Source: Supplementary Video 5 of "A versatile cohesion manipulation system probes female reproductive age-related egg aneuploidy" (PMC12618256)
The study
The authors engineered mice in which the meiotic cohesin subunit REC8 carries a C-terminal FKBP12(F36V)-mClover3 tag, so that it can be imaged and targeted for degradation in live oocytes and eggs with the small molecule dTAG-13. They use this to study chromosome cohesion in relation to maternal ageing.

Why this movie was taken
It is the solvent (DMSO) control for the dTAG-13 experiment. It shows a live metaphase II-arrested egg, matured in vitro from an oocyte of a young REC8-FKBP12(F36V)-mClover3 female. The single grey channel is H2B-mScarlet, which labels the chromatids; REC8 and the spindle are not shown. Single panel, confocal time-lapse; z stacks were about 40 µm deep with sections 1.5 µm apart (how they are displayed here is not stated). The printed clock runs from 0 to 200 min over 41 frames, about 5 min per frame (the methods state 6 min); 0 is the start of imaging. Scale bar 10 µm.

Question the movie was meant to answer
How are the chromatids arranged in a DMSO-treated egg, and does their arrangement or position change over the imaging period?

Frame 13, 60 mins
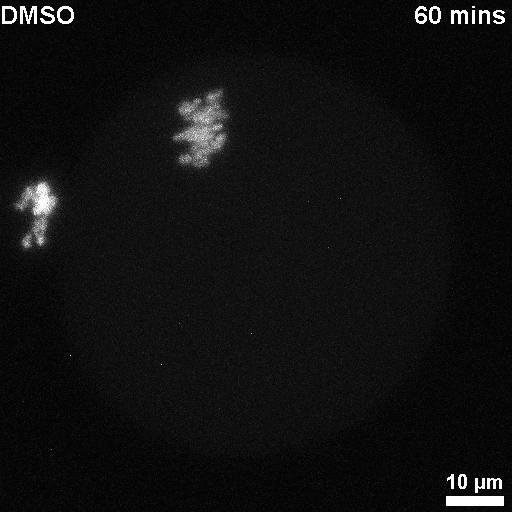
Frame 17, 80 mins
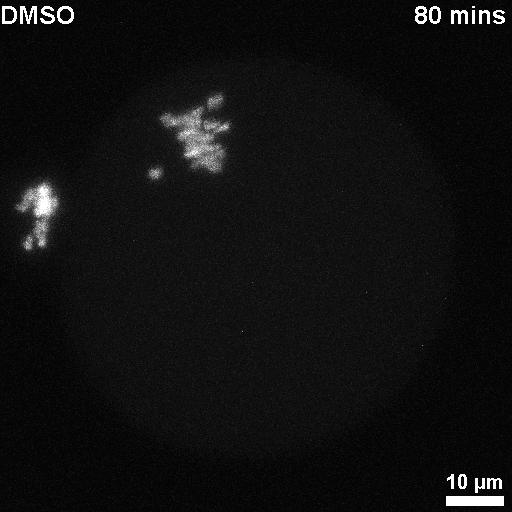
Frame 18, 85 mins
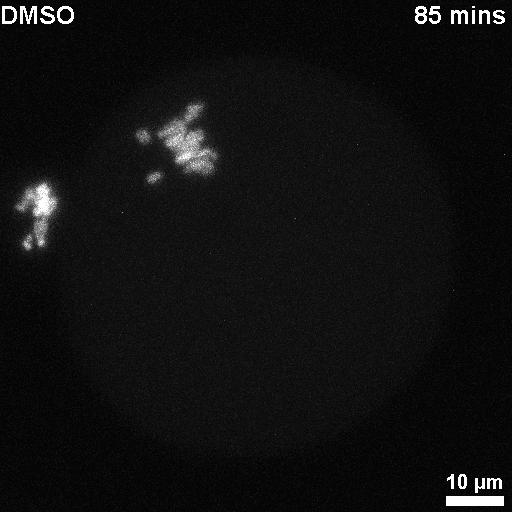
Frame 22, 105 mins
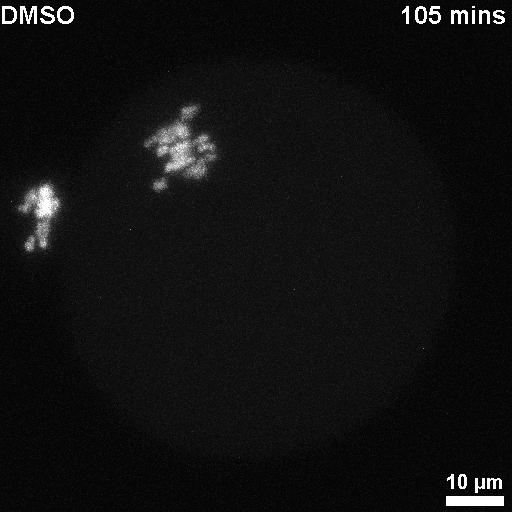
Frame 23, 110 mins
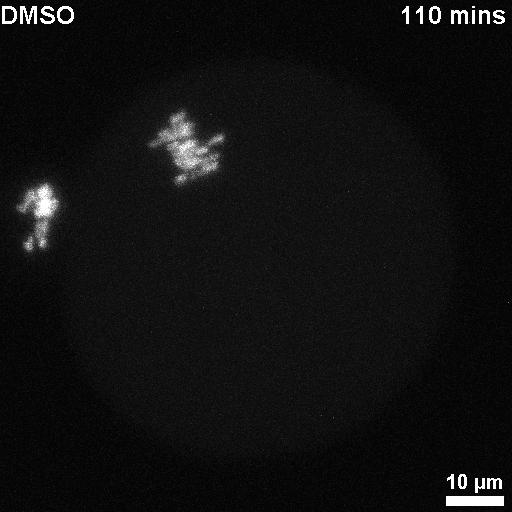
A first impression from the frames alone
A small piece of chromatin leaves the plate in a DMSO control egg and probably returns. Seen: the plate is compact at 60 min. At 65 min a compact piece stands about 2 µm clear, the gap reaches roughly 4 µm at 80 min, the piece then hovers near the inner rows, and by 110 min chromatin there is continuous with the plate. Established: with separase inhibited and REC8 intact, a bi-oriented pair should stay near the equator, while freed chromatids can be moved poleward and recaptured. Inference: this could be a single chromatid lost from its sister without dTAG-13, for example through a mildly weakened tagged REC8 or stress from handling and light. It could equally be a mono-oriented pair correcting its attachment. If the first holds, the control has a background rate of separation that static end-point counts would miss once the piece rejoins.

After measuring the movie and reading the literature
A control egg's chromatin piece leaves and rejoins
In one untreated control mouse egg, a small piece of chromatin about the size of a single chromatid moved up to 4 µm away from the aligned chromosomes and merged back within about 45 minutes; whether it was a single chromatid was not tested, and the paper already plots single chromatids in about 15% of such control eggs.

What decides the biology here cannot be tested: no centromere label, z stack or untagged metaphase II movie is available, and a search for a departing sister on the opposite side found none. The excursion occurs in one of four REC8-intact control eggs examined; the other three do not repeat it.

The event itself is real. In a mouse egg arrested at metaphase II, sister-chromatid pairs should stay on the spindle equator. Nothing is detached until 65 min, when a compact piece appears 1.7 µm from the plate. The gap reaches 3.9 µm at 80 min, and the piece merges with the plate by 110 min. Its signal is steady while isolated, and the polar body is stable, so noise and debris are poor explanations. It is also not solitary: other pieces protrude on both sides at 70-105 min, the plate's fitted axis turns, and the plate is narrower afterwards.

Identity is open. Its size and share of signal, 4.7%, match detached pieces in the dTAG-13 egg, median 5.0%, which the authors treat as single chromatids. But those pieces are not centromere-typed either, and 5% is nominally the share of a whole chromosome pair, with projection hiding an unknown part of the plate. I put a single chromatid at about 50% and an intact pair changing its attachment at about 37%.

The first reader's central idea, a background rate of separation in controls, is already in the paper: about 15-18% of control eggs have single chromatids in Figures 2e, 3d and 4c. Return is known too: the nearest paper opened, PMC9858517, found two or more separated chromatids in 2 of 20 young DMSO eggs and about 62% realignment after partial Rec8 loss. A tag-specific weakness is untested; equal aneuploidy in tagged and wild-type eggs does not favour it.

What is left as new is small: one live leave-and-return in one egg whose REC8 was not deliberately reduced. The paper's control stills stay compact, and no passage read mentions this excursion. A count at 90 min could miss chromatids that rejoin, but whether that happens in more than this egg is unknown. Centromere-labelled z stacks across many tagged and untagged control eggs would settle it. The printed 5 min clock conflicts with the stated 6 min, so durations may be a fifth longer.

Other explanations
Intact pair, mono-oriented or re-orienting: about 37%. For: return is natural; signal share near 1/20; no partner seen; the 100 min piece is two-lobed at 7%; metaphase II arrest retains about 20% merotelic/lateral attachments. Against: single-lobed, no larger than dTAG-13 pieces; in the CytoD egg a late piece of about 8% suggests a larger class exists, though it too is untyped; the same paper says chromosomes are stably positioned in arrest.
Plate or spindle turning, exposing a peripheral chromosome in projection, as the whole cause: about 12%, likely a contributor. For: several pieces protrude at 70-105 min; fitted axis changes. Against: a projected gap of 3.9 µm is a lower bound on true separation.
Debris, noise, display: about 1%; signal and polar body are steady.
Cause (tag, handling, light): untested. Equal aneuploidy in tagged and wild-type eggs (29 and 36 eggs) and 2 of 20 young DMSO eggs with at least two single chromatids in the earlier study do not favour a tag-specific cause, but neither tests excursions.

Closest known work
PMC9858517 (opened), nearest: mouse metaphase II eggs, H2B imaging. 2 of 20 young DMSO eggs had at least two prematurely separated chromatids (fixed, centromere-labelled), and in partly Rec8-degraded eggs without actin drug about 62% of misaligned chromatids returned within 3 h. Same: control separation, leave-and-return. Left as new: one live leave-and-return of a chromatid-sized piece in an egg whose REC8 was not deliberately reduced, identity unproven.
PMC6680117 (opened): live metaphase II; chromosomes described as stably positioned in arrest with about 20% merotelic/lateral attachments. Differs: no excursion in passages read.
PMC3149067 (opened): prolonged mitotic metaphase gives uncoordinated cohesion loss, scattering and spindle rotation. Differs: mitosis, scatter persists.
PMC5454377 (abstract only): securin loss and premature separation in aged eggs.
PMC12618256: source, opened.

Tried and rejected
Integrated signal as an absolute one-versus-two chromatid test: rejected, projection overlap; only the relative match to dTAG-13 pieces is kept. Opposite-side sister at 65-80 min: sought, not identified. That excursions are typical of REC8-intact controls: came out against, 0 of 3 at the base threshold. The same detector finds pieces in the dTAG-13 and CytoD eggs, so the negatives count. Threshold test: stricter levels add small protrusions in Gephyrin and DMSO+IgG and frames 5 and 33 here, so minor bulging is not unique. Noise, bleaching, saturation, splicing: checked, not the cause. Perpendicular distance treated as approximate.

